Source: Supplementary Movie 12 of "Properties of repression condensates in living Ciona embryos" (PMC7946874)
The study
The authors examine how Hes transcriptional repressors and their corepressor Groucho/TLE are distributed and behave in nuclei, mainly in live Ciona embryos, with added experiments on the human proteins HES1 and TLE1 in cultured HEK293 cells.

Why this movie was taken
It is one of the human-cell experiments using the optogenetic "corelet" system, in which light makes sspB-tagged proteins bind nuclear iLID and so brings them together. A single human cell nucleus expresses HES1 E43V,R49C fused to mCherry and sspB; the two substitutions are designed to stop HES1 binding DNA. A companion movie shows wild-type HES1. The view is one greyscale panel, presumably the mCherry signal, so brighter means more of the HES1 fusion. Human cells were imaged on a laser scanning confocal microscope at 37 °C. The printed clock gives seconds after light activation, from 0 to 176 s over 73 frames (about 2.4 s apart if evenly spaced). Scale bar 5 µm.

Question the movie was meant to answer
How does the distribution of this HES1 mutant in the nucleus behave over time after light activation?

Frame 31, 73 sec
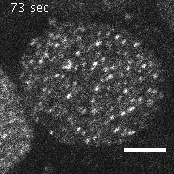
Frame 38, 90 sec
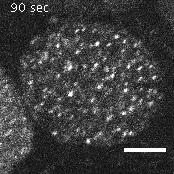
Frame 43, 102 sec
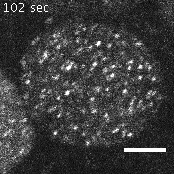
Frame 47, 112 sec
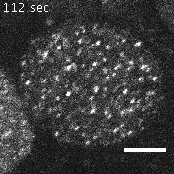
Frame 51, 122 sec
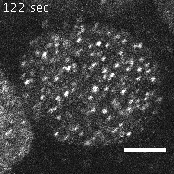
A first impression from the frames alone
Three condensates keep a nearly fixed chain geometry for about 100 s without merging or drifting apart. Seen: a bright focus has a weaker companion roughly 0.6-0.8 µm away and a third focus about 1 µm away on the opposite side. The same arrangement and orientation can be recognised at 73 s, in many later sampled frames (for example 124, 159, 164 and 169 s) and at 176 s, although members dim at times. Known: free droplets jostling independently should change spacing and angle over this time. Inference: the three may share one scaffold, such as a chromatin fibre or domain border, or a thin bridge of crosslinked fusion. That would be notable for a mutant designed not to bind DNA, and would point to indirect tethering through native HES1, Groucho/TLE or another partner, or to residual DNA contact. Separate chromatin pockets that move together are a simpler alternative. The notes follow other pairs but not this chain.

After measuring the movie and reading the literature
Three still droplets, linkage not shown
In one cell nucleus, three light-induced HES1 droplets keep nearly the same spacing and angle for about 100 seconds, but shared drift of the nuclear contents plus low individual movement is enough to account for it, and whether anything ties them together could not be tested well.

The key test, whether the three foci move as a linked unit, could be run only weakly: my control recovered truly tethered pairs poorly, and this is one triplet in one nucleus, imaged in one plane without a chromatin marker.

Blue light gathers this DNA-binding mutant of HES1 into dozens of small nuclear foci. The first reader saw three that keep their arrangement and asked whether something ties them together. The arrangement is real. In 43 frames the centre and upper-right foci were found every time and the lower-left one 38 times. Spacings were 0.69 and 1.20 µm with SDs near 0.1 µm, angles varied by about 5°, and nothing merged. It is not a side lobe of the bright spot. It was the steadiest of 41 local triplets, though picked by eye for steadiness.

Steadiness alone does not show linkage. Foci across this nucleus drift left by about 0.27 µm and the three go with them. With that removed, each moves little: 0.09-0.11 µm rms against a median of 0.147 µm. A fourth focus outside the chain is quieter still and just as fixed. Independent motion would then give pair fluctuations of 0.137, 0.139 and 0.148 µm; observed values are 0.116, 0.135 and 0.138 µm. The pairs involving the third focus show almost no residual co-motion (0.05 and 0.12).

Some measurements go the other way. The closest pair fluctuates less (ratio 0.85) and shares more slow motion (0.54) than most injected independent pairs, and resembles the injected tethered median. One pair outside the chain also shares slow motion (0.58). Other foci within 3 µm are more mobile than the three. But 89 ordinary close pairs span ratios of 0.72-1.14 and slow correlations of 0.18 with SD 0.45, so the pair does not stand out.

The simplest account is separate foci in a small quiet patch, carried by shared drift. That chromatin cages them is inferred. Wild-type HES1 and TLE nuclei, one of each, also show foci holding position, with 16 and 13 usable tracks; in the Ciona movie viewed, large mutant droplets fuse.

The paper calls the mutant droplets more dynamic and gives only start and end images of this nucleus. Chromatin-constrained, slowly coalescing corelets in human nuclei are already published; only this triplet is additional. The observation stands. The shared-scaffold or indirect DNA tether reading is not supported, and not excluded.

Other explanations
1. Shared scaffold or bridge joining all three (about 7%). For: steadiest of 41 triplets. Against: A-C and B-C residual correlations 0.05 and 0.12, slow 0.13 and -0.03; D is as fixed outside the chain. The test is weak: 19 injected tethered pairs gave correlation 0.21 [10-90% -0.32 to 0.70] and ratio 0.88 [0.54-1.12]; 18 independent pairs gave -0.05 [-0.37 to 0.24] and 1.02 [0.91-1.15]. A tether is not excluded.
2. Local coupling of A-B (perhaps B-D) only, through the surrounding gel or a link (about 12%). For: A-B ratio 0.85 and slow correlation 0.54. Against: both within the spread of other close pairs.
3. DNA tethering through native HES1, TLE or residual contact: a possible cause of 1 or 2, not testable here (no chromatin, TLE or locus label, no WRPW or dimerisation mutant movie).
4. Optical or tracking artefact (about 2%). Against: no side lobe in the mean spot; the foci are visible in smoothed unlinked frames. Caveat: the 2.5 px link gate limits apparent motion for all foci.
Remaining probability is for causes not considered.

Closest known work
Nearest: PMC12254321 (opened, passages). Same: corelet condensates (FUS, HNRNPA1) in human nuclei, constrained by chromatin; FUS_N motion by pairwise MSD. Differs: no HES1, no fixed triplet. Left as new: only this particular triplet in one nucleus.
PMC10104779 (opened, passages): says synthetic nuclear condensates grow and coalesce slowly through constrained, subdiffusive motion. Differs: about sizes.
PMC8613291 (opened, passages): simulated chromatin slows nucleolar droplet coalescence.
PMC6879204 (opened, passages): nucleolar pairs move independently unless about to fuse; larger bodies, longer times.
PMC9225503 (opened, passages): RNA Pol II moves coherently over about 1 µm.
Lee, Wingreen and Brangwynne 2021 (Nat Phys): seen only as a citation.

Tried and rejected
Side-lobe artefact: rejected. Whole-image drift: low-pass registration 0.1 px or less, while foci drift about 2 px left. First automatic seeding missed B and mapped it onto A; A-D were then seeded by hand. Frame-to-frame step correlations -0.17 to 0.11, dominated by localisation noise. First injection control returned nothing; a lighter one was run, and it had low power. Injected brightness was not matched to the chain afterwards; recovered motion was (rms 0.095-0.098 µm). Far-focus comparison finished for A and B only before an error: 8 (A) and 6 (B) foci over 3 µm away had pair rms of 0.14 µm or less; but A-B (0.116) is steadier than most of these distance bins' medians (0.166-0.193).

